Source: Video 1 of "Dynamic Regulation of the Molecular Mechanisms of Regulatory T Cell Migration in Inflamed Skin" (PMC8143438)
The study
The authors use multiphoton intravital microscopy of flank skin in living, anaesthetised Foxp3-GFP mice to study how Tregs behave in the dermis with and without inflammation, and test the roles of RGD-binding integrins and PI3K p110δ signalling.

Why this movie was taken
It is part of the basic description, with no inhibitor given. Single-panel clips are joined in sequence: untreated skin, then 24 h, 48 h, 72 h and 6 days after oxazolone challenge of the flank in previously sensitised mice (contact sensitivity). Whether any clips share a mouse or region is not stated; do not follow cells across cuts. Green: Tregs (GFP). Blue: dermal collagen (second harmonic signal). Yellow: hair follicles. No migration tracks are drawn. Stacks 100-150 µm deep (2 µm steps) were taken every 60 s; each clip covers about 30 min. Many file frames are repeats. Scale bar 40 µm.

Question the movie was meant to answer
How do the number, position and movement of dermal Tregs compare between untreated skin and different times after challenge?

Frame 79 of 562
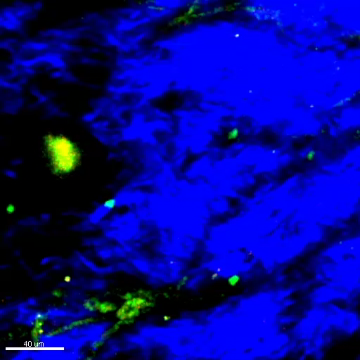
Regulatory T cells live among the collagen bundles and hair follicles of the dermis, where they restrain immune responses and help preserve tissue tolerance. GFP reports Foxp3, their defining transcription factor, while the collagen scaffold shows itself by second harmonic signal. In mouse skin generally, many resident Tregs gather near follicles and move little. Oxazolone is a hapten: in sensitised mice, re-exposure reactivates memory T cells, causing vessel leakage, leukocyte influx and matrix remodelling. The series asks whether that inflammation changes how many Tregs the dermis holds, where they sit and how they crawl; elsewhere, T cells in inflamed skin can use RGD-binding integrins to grip matrix proteins such as fibronectin.

The title card before this clip reads "Uninflamed skin", so this is the resting baseline. The dermis holds few Tregs: about five compact cells, each roughly 5-8 µm across, spread singly over a field of some 250 µm. Several sit in collagen-poor clefts between dense bundles, one lies against a fibre bordering the space around a follicle, and another lies within that space. The larger granular and strand-like bodies with mixed signal are probably follicle material or autofluorescent cells, not Tregs. Rounded shapes would suit slow cells, but one time point cannot show motility.

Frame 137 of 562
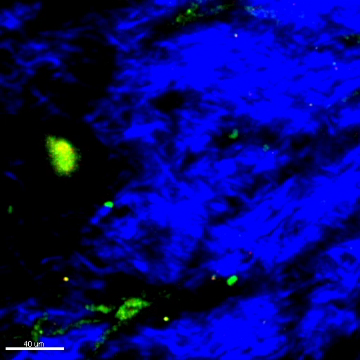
One Treg is patrolling the collagen-poor cleft while its neighbours stay in place, so this dermis holds both motile and near-stationary Tregs. The crawling cell first edges outward along the cleft, curves round, then heads back toward a second Treg that barely moves. It ends about 30 µm from its start after a path of roughly 50 µm. Since the clip spans about 30 min, it averaged at least 1.5 µm/min. Its route suggests that the gap between dense bundles offers easier passage, though matrix adhesion or local chemokines could also steer it.

The Treg on the fibre beside the follicle space and the one in the lower cleft shift only slightly and change outline, as if held locally while probing. The Treg within the follicle space fluctuates in GFP signal without travelling, probably through small depth changes. The larger bodies keep their positions, which favours fixed structures over crawling Tregs. A compact shape at one time point therefore did not predict immobility.

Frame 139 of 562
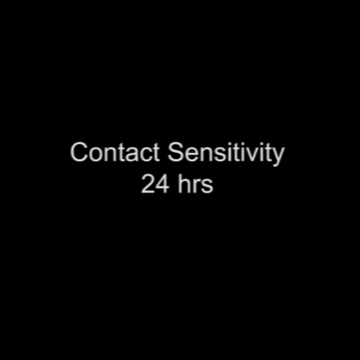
The title card moves the series to skin 24 h after oxazolone challenge and shows no tissue, so it says nothing yet about how the Tregs respond. The baseline to compare with is the uninflamed dermis just seen: sparse Tregs, one crawling and the others nearly stationary.

In contact sensitivity generally, the dermis is swollen by 24 h: reactivated memory T cells and innate signals have activated vessel endothelium, and neutrophils and further T cells have entered. Tregs could respond in two separable ways. More GFP-positive cells would probably mean mainly recruitment from blood, since one day leaves limited time for local division, although redistribution or new Foxp3 expression could contribute. Faster crawling could instead come from chemokines, antigen-driven activation or a loosened, fibronectin-rich matrix. Number and speed therefore need to be judged separately, and a different field could alter the count by itself.

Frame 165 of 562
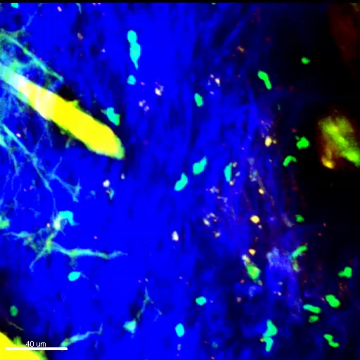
By 24 h after challenge, this dermis holds far more Tregs than the untreated field: roughly 25 compact GFP-positive cells, against about five, in an area of similar width. Recruitment from blood through inflamed vessels is probably the main source, but a different region, stack depth or mouse could account for part of the difference.

The Tregs are spread widely rather than gathered at follicles. Some overlap dense collagen, while others occupy the collagen-poor tissue around the follicle-like structure. Because the stack appears projected, overlap does not prove that a cell is squeezed between fibres, and weak collagen signal need not mean matrix breakdown. Several Tregs are elongated or bent, up to about 13 µm long, as amoeboid T cells often are when crawling, but the baseline clip showed that shape at one moment is a poor guide to speed.

The long branching strands near the follicle are probably autofluorescent stroma, and the small mixed-signal granules are probably autofluorescent too, so I leave both out of the count.

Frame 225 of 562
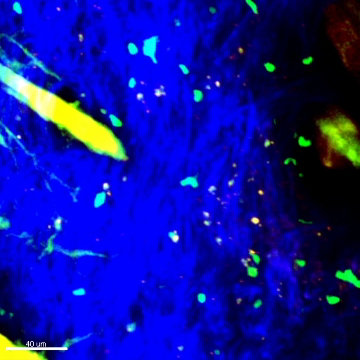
About half of the newly abundant Tregs are patrolling and about half hold their ground, so by 24 h the crawling cells have risen from one to a dozen or so, while many settled cells share the same dermis. The trio in mid-dermis disperses, and one of its members crawls some 30-35 µm toward a fixed neighbour, lingers beside it, then returns, reshaping as amoeboid T cells do. Another Treg passes close by a second fixed neighbour and moves about 50 µm through the dermis in some 14 min, roughly 3.5 µm/min. Fixed and fast cells so close together suggest that each cell's own state or contacts matter, not only a tissue-wide signal.

Beside the long follicle, one Treg stays put while another appears to creep along to the follicle's tip and then leave it. The Tregs beside the second follicle only change outline, perhaps held by adhesion or local antigen-presenting cells. Total numbers stay near 25, so this interval shows redistribution and turnover through the imaged volume, without clear net recruitment. Crossing dense collagen weakens the idea that Tregs need clefts, although the projection hides their depth. Chemokines and integrin grip could both drive this crawling. The branching strands stay in place but dim, which supports fixed stroma.

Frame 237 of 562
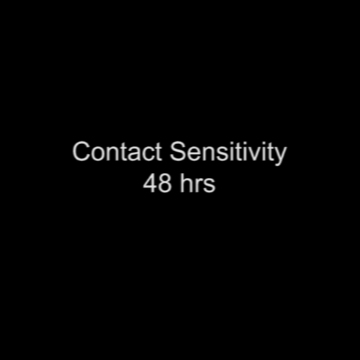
The series now moves to skin 48 h after oxazolone challenge. The title card shows no tissue, so the last view of the Tregs remains the 24 h dermis, where they were numerous and about half were crawling.

In contact sensitivity generally, swelling peaks at about 24-48 h, while effector T cells still release cytokines such as IFN-γ. Tregs then help limit the response, partly by consuming IL-2 and by releasing IL-10. Two days also leaves more time for local division, so a further rise in Treg number could no longer be credited mainly to recruitment from blood.

Number and movement may also separate here. If Tregs stay abundant but slow down, fading chemokine or antigen signals, or longer contacts with antigen-presenting cells, would be plausible causes. If they keep crawling, the signals and matrix grip that support patrolling probably persist. The field may be new, so individual cells cannot be carried across the cut.

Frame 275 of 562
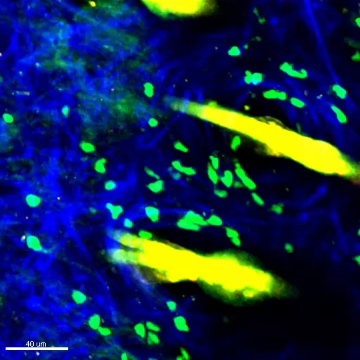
At 48 h after challenge, this dermis holds about 50 Tregs, roughly twice the 24 h count in a field of similar width (about 230 µm). Continued recruitment and local division could both contribute, but a different region, depth or mouse could also shift the number.

The Tregs are now unevenly spread. Many crowd the collagen-poor dermis between two follicles, several of them touching, while those in the denser collagen are mostly single and rounder. Few lie against the bright follicle cores. The dark sleeve around each core is probably follicle epithelium, leaving most Tregs in the surrounding dermis. Such groups could form around antigen-presenting cells or a venule, neither of which is labelled; pairs could also be recent divisions or cells overlapping in projection.

Many Tregs between the follicles are elongated, one profile reaching about 20 µm unless it is two cells end to end. That suits crawling along fibres, but this first view cannot show speed. I leave the diffuse haze over the collagen out of the count as probable autofluorescence.

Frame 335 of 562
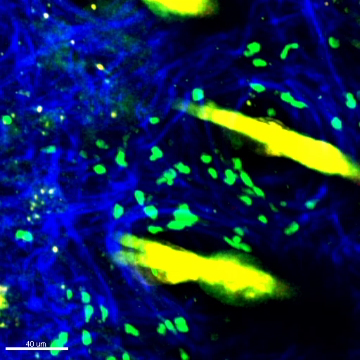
Tregs at 48 h keep patrolling despite their crowding, and they do so more widely than at 24 h: at least half travel more than a cell length, against a minority that hold still. What appears to be one Treg glides about 35 µm along the upper follicle's underside toward its narrow end in about 6 min, close to 6 µm/min, then slows at the tip. Another seems to round that tip from the opposite flank and enter the crowd, so the tip may lie on a shared route. Between the follicles, Tregs repeatedly gather, change shape and separate.

The cluster beside the lower follicle persists while its outline shifts and neighbours come and go, making chance overlap alone less likely. Antigen-presenting cells or local adhesion could retain these Tregs. So could a venule: in other work at this stage, about 40% of dermal Tregs came close to a microvessel and stayed about 15 min (PMC12206477). A few single cells in and beside the denser collagen also barely move, so arrest does not require a cluster. Numbers stay near 50-55, with no clear division.

Mixed-signal granules appear late in the dense collagen, some in a cluster. They are probably autofluorescent material, perhaps in arriving myeloid cells, although laser damage or depth drift could also reveal them.

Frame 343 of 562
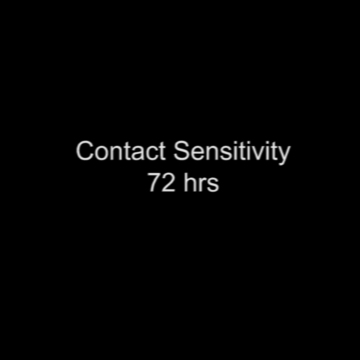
The series moves to skin 72 h after oxazolone challenge, but the title card shows no tissue, so the 48 h dermis remains the latest evidence: about 50-55 Tregs, many still patrolling and some held in clusters.

In contact sensitivity generally, swelling is often past its peak by 72 h, as hapten is cleared and effector T cells receive less stimulation. Treg number then depends on the balance of entry, local division, death and exit through lymphatics, so a high count could mean retention as easily as continued recruitment. A fall could mean departure or death, though lower Foxp3 expression would also dim the reporter.

Movement gives a separate test. Continued crawling would suggest that chemokine cues and integrin-supported grip outlast peak swelling, whereas rounder, stationary Tregs would suggest a return toward the mostly settled baseline. A different field could again change both number and clustering.

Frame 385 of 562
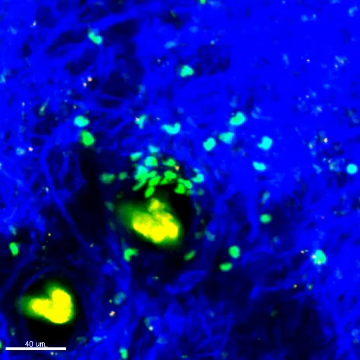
At 72 h after challenge, this dermis still holds many Tregs, about 40 in a field roughly 240 µm wide. That is well above the untreated five but below the 50-55 seen at 48 h, a gap too small to establish a decline when the field may differ.

Position is more striking. Some 15-18 Tregs crowd against one side of a follicle, in a patch about 45 µm across where the collagen meets its dark sleeve, whereas the neighbouring follicle has few. A follicle alone is therefore not enough to gather them. In other work, CD4 T cells, many of them lacking Foxp3, cluster with antigen-presenting cells around follicles, and a contact sensitiser enlarges those clusters through CCL5-dependent recruitment (PMC4866325). Adult Tregs use CXCR4 to reach follicles whose keratinocytes make CXCL12, while CCL20 has that role in newborn skin (PMC12871648). Similar signals, or hapten entering through the follicle, could be retaining Tregs here; a nearby venule or division could also supply them.

Many clustered Tregs are elongated and touching, while those over dense collagen are mostly single and rounder. Whether the cluster is arrested or milling needs later frames, and projection hides whether any cells have entered the follicle epithelium.

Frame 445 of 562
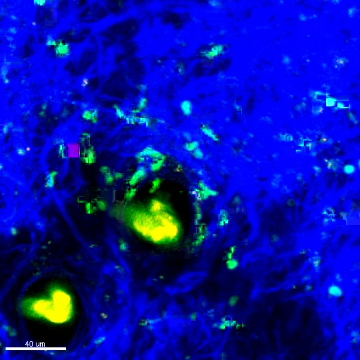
The follicle-side Tregs are milling rather than arrested, and over this interval their crowd loosens into an arc around the follicle. They first stay packed while reshaping and changing places. The group then opens: some Tregs line the follicle's flanks, up to about 40 µm from the original patch, while others lie among the nearby collagen. Many stretch parallel to the rim, which suggests guidance by the perifollicular collagen or basement membrane, probably with integrin grip.

Patrolling also extends well beyond the crowd. Single Tregs make long excursions through the surrounding collagen, often at 2.5-4.5 µm/min; one leaves the crowd's outskirts and covers about 40 µm in 10 min. This weakens stable binding to one antigen-presenting cell as the cause of crowding. A local chemokine or brief, repeated contacts could hold Tregs nearby while letting them crawl. Some now overlap the dark sleeve, though projection cannot show entry into the epithelium.

The neighbouring follicle stays Treg-poor even though at least one Treg crawls past its flank without stopping, so access does not seem to be what it lacks; a retaining signal may be missing there. A few other Tregs barely travel throughout. Numbers show no clear fall. The fragmented outlines at the end are compression damage, not dying cells.

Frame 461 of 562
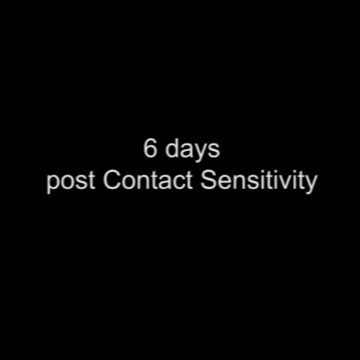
The series moves to skin 6 days after oxazolone challenge. The title card shows no tissue, so the latest evidence is still the 72 h dermis, where roughly 40 Tregs were present and many milled around one follicle.

In contact sensitivity generally, swelling has largely subsided by 6 days: most hapten has been cleared, effector T cells have died, left or settled as resident memory cells, and the matrix is being repaired. Tregs may outlast that resolution. In other skin models, some persist as memory Tregs, supported by IL-7, and temper later responses, so a count above the untreated five would suggest retention, though continued low-level entry could also maintain it.

Movement should help show whether the tissue has reset. Mostly stationary Tregs would suggest that inflammatory cues or matrix grip have faded, even if numbers remain high; continued crawling would suggest that these supports outlast visible inflammation. The field may again be new.

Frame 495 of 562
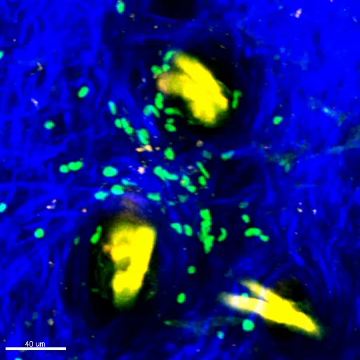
Six days after challenge, this dermis still holds about 50 Tregs in a field roughly 240 µm wide, so Treg abundance has probably outlasted peak swelling. Retention supported by IL-2, IL-7 or residual antigen could explain this, as could slow entry or local division. With possibly different fields, the small excess over 72 h is not evidence of a rise.

The Tregs are concentrated in a band between two follicles, where collagen signal is weaker, while the densest collagen is nearly empty. Several line or overlap the dark sleeve of one follicle, mostly on the flank facing this band, and the third follicle has few. That unevenness again argues for a local niche of chemokine, antigen-presenting cells or a venule, rather than attraction to every follicle.

Some Tregs are elongated, and several touch in a chain about 30 µm long, perhaps sharing a path or contact site. Those over dense collagen are mostly single and rounder. Whether patrolling also persists needs later frames.

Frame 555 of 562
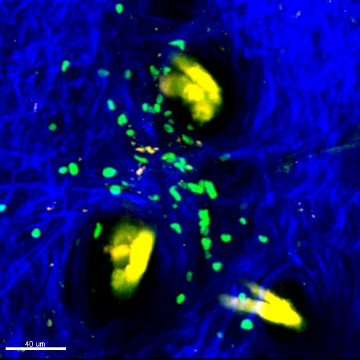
Six days after challenge most Tregs have settled while a minority keep patrolling, so abundance has outlasted the widespread movement seen at 48 and 72 h. At least half barely leave their places, staying within about one cell width for 20 min or more, and only about a dozen clearly travel. That small moving share resembles the untreated skin, where one of five crawled, but at far higher density.

The cells that do move still move well. What appears to be one Treg crawls within the dark sleeve around the end of the upper follicle toward its opposite side, pausing on the way; it follows the curve for about 65 µm in 30 min, which again suggests guidance by the follicle sheath or its surrounding collagen. Another crosses the sparse dermis and joins the crowded band, while a third heads away from the band at nearly 4 µm/min. Inflammation's decline may therefore switch individual Tregs from patrolling to retention rather than slow them all.

The chain beside the band stays in place with only small reshaping, which argues against cells merely passing along a shared path; adhesion or an antigen-presenting cell could hold them. Roughly 45-50 Tregs remain, with no clear change, though fading collagen signal hints at depth drift or bleaching. In other work, skin treated with a contact sensitiser retains CD4 T cells better and recruits more of them long after the lesion resolves (PMC4866325), which would fit settled, persistent Tregs.

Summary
Foxp3-positive Tregs police the dermis by crawling through collagen and around follicles, pausing where local cues or adhesion hold them. In untreated skin, about five Tregs occupied the field; one patrolled a collagen-poor cleft while the others barely travelled. By 24 h after challenge, about 25 were present and about half crawled, some across dense collagen. At 48 h, 50-55 crowded mainly between two follicles, most of them moving around a persistent cluster. At 72 h, about 40 remained, many packed against one follicle; that crowd milled, then loosened into an arc around it, while single Tregs made long excursions. At 6 days, 45-50 persisted in a band between follicles, but most had settled and only about a dozen crawled. Inflammation therefore probably both enlarged the Treg pool and mobilised it, and the two effects came apart: number stayed high at 6 days while the moving share fell toward the untreated state. Recruitment from blood probably began the rise; retention, local division or continued entry could sustain it. The movie shows neither entry from vessels nor clear division, and does not test suppression, integrins or chemokines.

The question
The movie answers partly. Number is clearest: every challenged field held at least five times the untreated count (frame 79 against 165, 275, 385 and 495). The order among 24 h, 48 h, 72 h and 6 days is not secure, because each time has one field, possibly from different mice or depths. Position changed from sparse single cells to uneven crowds near or between some follicles, most clearly at 72 h and 6 days (385, 445, 495, 555), but follicle content differs between fields. Movement spread and then narrowed: about half of the Tregs travelled at 24 h, at least half at 48 and 72 h, and a minority at 6 days (137 against 225, 335, 445 and 555). Individual crawlers covered ground at about 2-4 µm/min at most challenged times, including 6 days, with one brief run near 6 µm/min at 48 h. The change therefore lay more in how many Tregs moved than in how fast a mover went. Other work gives a mean of about 2.3 µm/min at 48 h (PMC12206477).

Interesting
1. Tregs favoured some follicles over others: at 72 h they crowded one, while its neighbour stayed nearly empty although at least one Treg crawled past it. Local chemokine, antigen or hair-cycle stage could mark a follicle. I am confident of the unevenness, unsure of its cause. Staining for CXCL12, CCL5, antigen-presenting cells, venules and cycle stage, then blocking CXCR4, which adult skin Tregs use to reach follicles (PMC12871648), would test this.

2. Tregs appeared to follow follicle curves, running along a follicle's underside at 48 h, spreading along the rim at 72 h and, in one probable track, travelling about 65 µm around a follicle at 6 days. The sheath or circular collagen could guide them. I am moderately confident. Three-dimensional tracking against fibre orientation, with and without RGD-integrin blockade, would separate guidance from projection.

3. Settled and crawling Tregs lay side by side at every time, including a lasting cluster at 48 h and a chain at 6 days, and the settled share was largest at 6 days among the challenged fields. These could be contacts with antigen-presenting cells, perivascular niches, daughter cells or Tregs becoming resident. I am confident that they persisted over these clips, but not of their cause. CD11c reporters, vessel dye, EdU, residency markers such as CD69 and MHC class II blockade would distinguish these explanations.

